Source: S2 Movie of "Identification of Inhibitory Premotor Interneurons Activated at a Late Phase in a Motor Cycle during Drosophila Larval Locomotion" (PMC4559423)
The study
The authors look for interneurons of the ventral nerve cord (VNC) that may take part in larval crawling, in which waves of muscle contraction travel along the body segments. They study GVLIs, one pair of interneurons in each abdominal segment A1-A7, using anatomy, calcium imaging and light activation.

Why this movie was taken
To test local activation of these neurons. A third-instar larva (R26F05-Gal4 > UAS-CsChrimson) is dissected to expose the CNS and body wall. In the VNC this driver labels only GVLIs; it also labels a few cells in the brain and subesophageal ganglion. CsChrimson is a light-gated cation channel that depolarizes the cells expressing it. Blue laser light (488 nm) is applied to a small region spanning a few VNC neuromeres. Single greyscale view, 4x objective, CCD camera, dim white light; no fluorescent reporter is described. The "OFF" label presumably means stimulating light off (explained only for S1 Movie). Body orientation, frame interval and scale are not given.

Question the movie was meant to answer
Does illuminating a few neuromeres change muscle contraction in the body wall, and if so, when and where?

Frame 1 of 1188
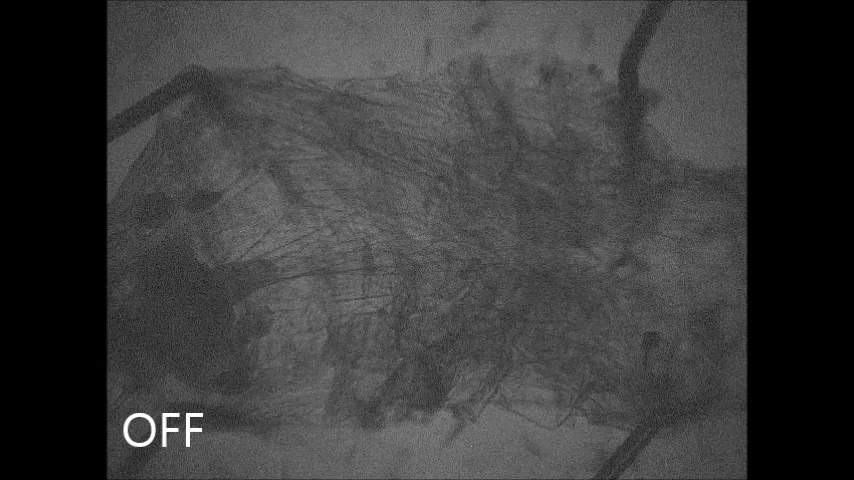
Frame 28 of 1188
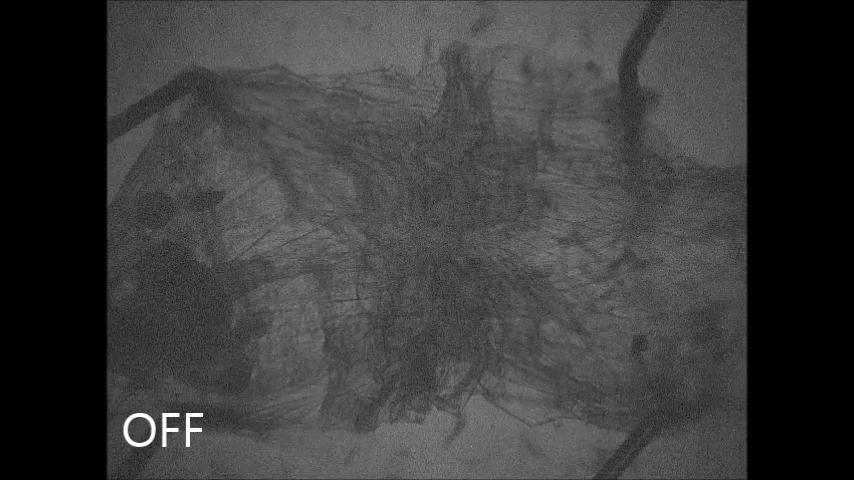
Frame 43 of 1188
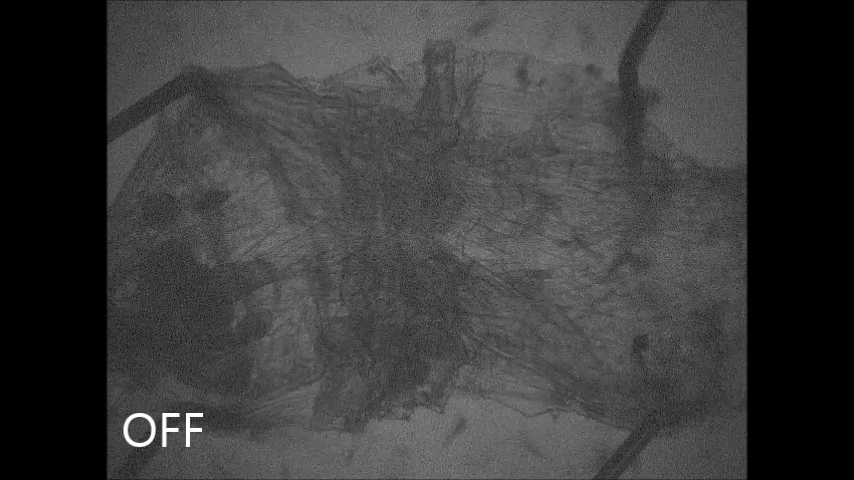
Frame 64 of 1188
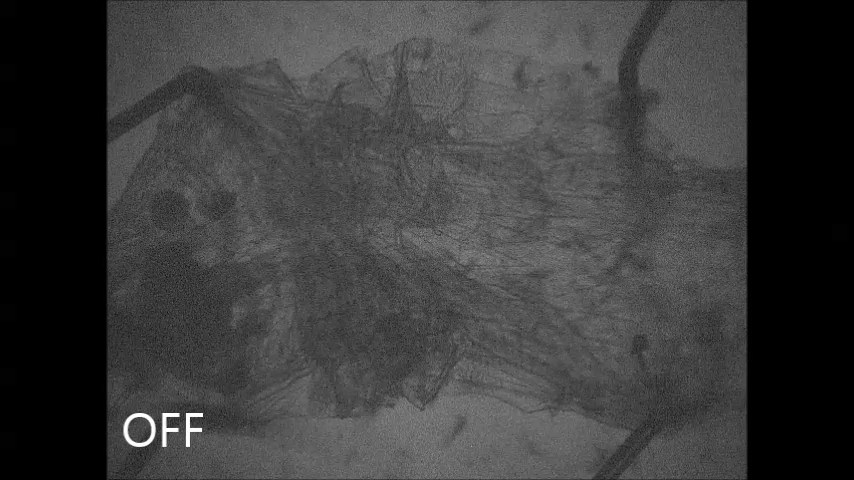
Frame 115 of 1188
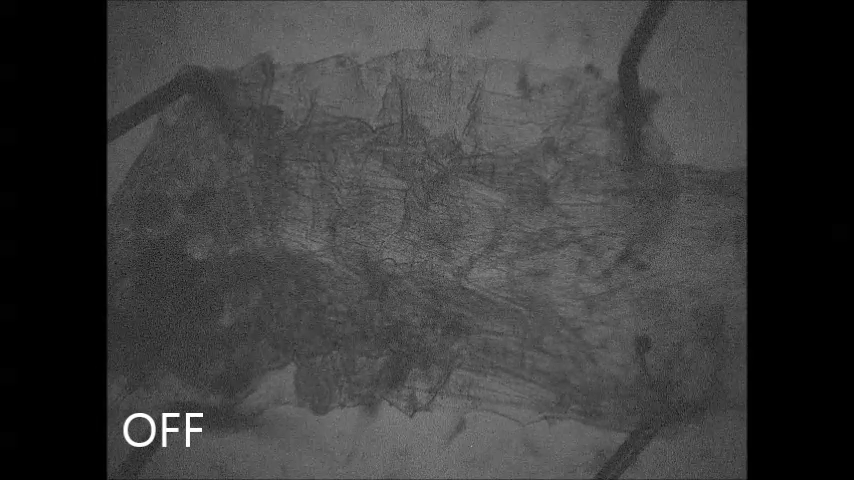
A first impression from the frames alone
The next wave arrives on schedule even though the lit wave was cancelled. Frames: frame 1 resembles the body posture around 500-508 and around 1000-1003, so contraction enters the midbody roughly every 490-500 frames. Tail onsets near 281 and 775 give a similar spacing. The first interval follows a completed wave and the second follows an arrested one. Inference: the posterior rhythm generator may keep its own clock and not wait for the wave to reach the head or for anterior feedback. This argues against the summary's idea that a failed hand-over resets the rhythm. One coincidence limits the reading: light ended near 655, about when the lit wave would have finished, and the delay from there to the next tail contraction (about 120 frames) resembles the pause after the first wave (about 125 frames). A reset by light-off and an undisturbed clock therefore predict nearly the same timing here.

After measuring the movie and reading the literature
Next crawling wave came on time after arrest
In two dissected fly larvae a crawling wave was stopped partway by light, yet the next wave started about as long afterwards as the stopped one had followed its predecessor, although one pair of intervals per animal cannot show that a tail clock keeps the time.

Untested first: neither movie has two consecutive unlit intervals, light-off phase was not varied, and no nerve activity was recorded. A clock cannot be proved here.

Larval crawling waves run from tail to head. The first reader saw that, after light on GVLIs stopped one wave, the next arrived on schedule, and proposed a posterior clock.

The timing is real in 2 of 2 animals, one event each. In S2 a kymograph shows a completed wave, a stalled wave and another completed wave. Posture matching gives 506-516 frames, then 476-488, ratio 0.92-0.96. S3 gives 426-444, then 446-458, ratio 1.01-1.08. The stalled wave did not reach the head in either: anterior similarity to head arrival peaked at -0.05 and -0.06, against 0.92 and 0.94 for the next wave. Small head-end movements did persist, more twitchy in S3.

The 'tail onset' evidence fails. Its two onsets make one interval, with no unlit partner, and the second is stepwise with release of the stalled band. In S3 the return shift comes later than the wave interval predicts, though its match is weak. Neither midbody interval is free of light.

A light-off reset with the animal's normal pause predicts wave 3 at about 1038 in S2 and 994 in S3. Observed: 995 and 913. Equal intervals predict 1013 and 899, nearer in both (inference). A light-off reset with a shorter pause survives. So does a timer restarted by launch or arrest, which predicts the same times as a clock. Natural intervals also vary: I read roughly 52, 60 and 59 s off the source paper's S3 Fig, from one isolated CNS, and published fictive cycles are 8.1 +/- 2.8 s. The agreement is therefore no tighter than ordinary variation might give.

What is seen is that a muscle wave need not reach the head before the next begins. The cause is inferred. That result is of a known kind: PMC4959844 reports, citing Kohsaka 2014, that after PMSI inhibition a new wave began at the posterior end. Inada et al. saw restart at the halted place, but in only about 18-28% of cases after 5-10 s silencing; light lasted about 9 s here, by inferred frame rate. What is left as new is the near-equal interval in two animals.

The source paper reports the arrest in 8 of 11 larvae, and Fig 5 ends there. Several unlit intervals followed by light ended at varied phases would decide.

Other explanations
Rivals overlap, so these do not sum to 100%.
1. Light-off reset with a shorter pause than after a normal wave. For: a free delay per animal fits both. Against: light-off to wave 3 is about 340 frames in S2 and about 245 in S3 (0.67 and 0.56 of interval 1), and the normal-pause version misses by 43 and 81 frames. About 20%.
2. Timer restarted by launch, arrest or light onset. For: return shift comes about 250 frames after arrest in both (520 to 775; about 500 to 745, read by eye). Against: nothing; predicts the same times as a clock because these events fall at a fixed phase of wave 2. About 30%.
3. Central wave continues silently to the head, so head-to-tail hand-over still occurs. For: small anterior movement remains; no nerve record. Against: after motoneuron silencing the wave stops rather than reappearing further forward (PMC3247229). About 15%.
4. Chance match of loosely regular intervals. For: n=2. Against: both within 8%. About 25%.
5. Artefact (splice, lost frames, drift). Against: no duplicate frames, no jump beyond the label gaps. Under 5%.

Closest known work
NEAREST OPENED: PMC4959844. It states that in Kohsaka et al. 2014, when activation of PMSIs (a sister inhibitory class) ended, the wave did not continue from the inhibited segment but a new wave started at the posterior end. Same kind of event. Left as new: only that the next wave falls within about 8% of the earlier interval, in 2 animals with GVLIs. Kohsaka 2014 itself was not found or opened, so its timing is unchecked. That paper's model re-starts cycles by T2-to-A8 coupling; a strict need for the muscle wave to reach T2 fits poorly with both movies.
PMC3247229 (opened): motoneuron silencing pauses the wave, which restarts at the halted place in 80-90% after 1 s, about 18-28% after 5-10 s, about 4% after 20 s. Same assay; next-wave schedule not seen in passages read.
PMC4637366 (opened): isolated CNS; a wave can begin before the last ends; waves persist after ablating the normal starting segments. No arrest.
PMC3616270 (opened): model with posterior restart when external drive overcomes inhibition from the last wave.
PMC10409504 (opened): interwave phase sets frequency; no arrest.
PMC4965782 (opened): local CLI excitation; no next-wave timing.

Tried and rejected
Tail onset as independent evidence: rejected (one interval; unlike events). S3 return shift: went against a fixed cycle (about 560-600 frames versus about 440), but match weak. S3 wave matching at phases 21-31 is weak on most crops (r about 0.25-0.5); phases 41-51 are stronger and give ratios 1.02-1.08. S1 body length: segmentation failed in lit periods. Single-pixel flash detection in S3 was contaminated by movement; label times used instead. Head arrival was first read by eye (130, 140), then measured as 123 and 139.

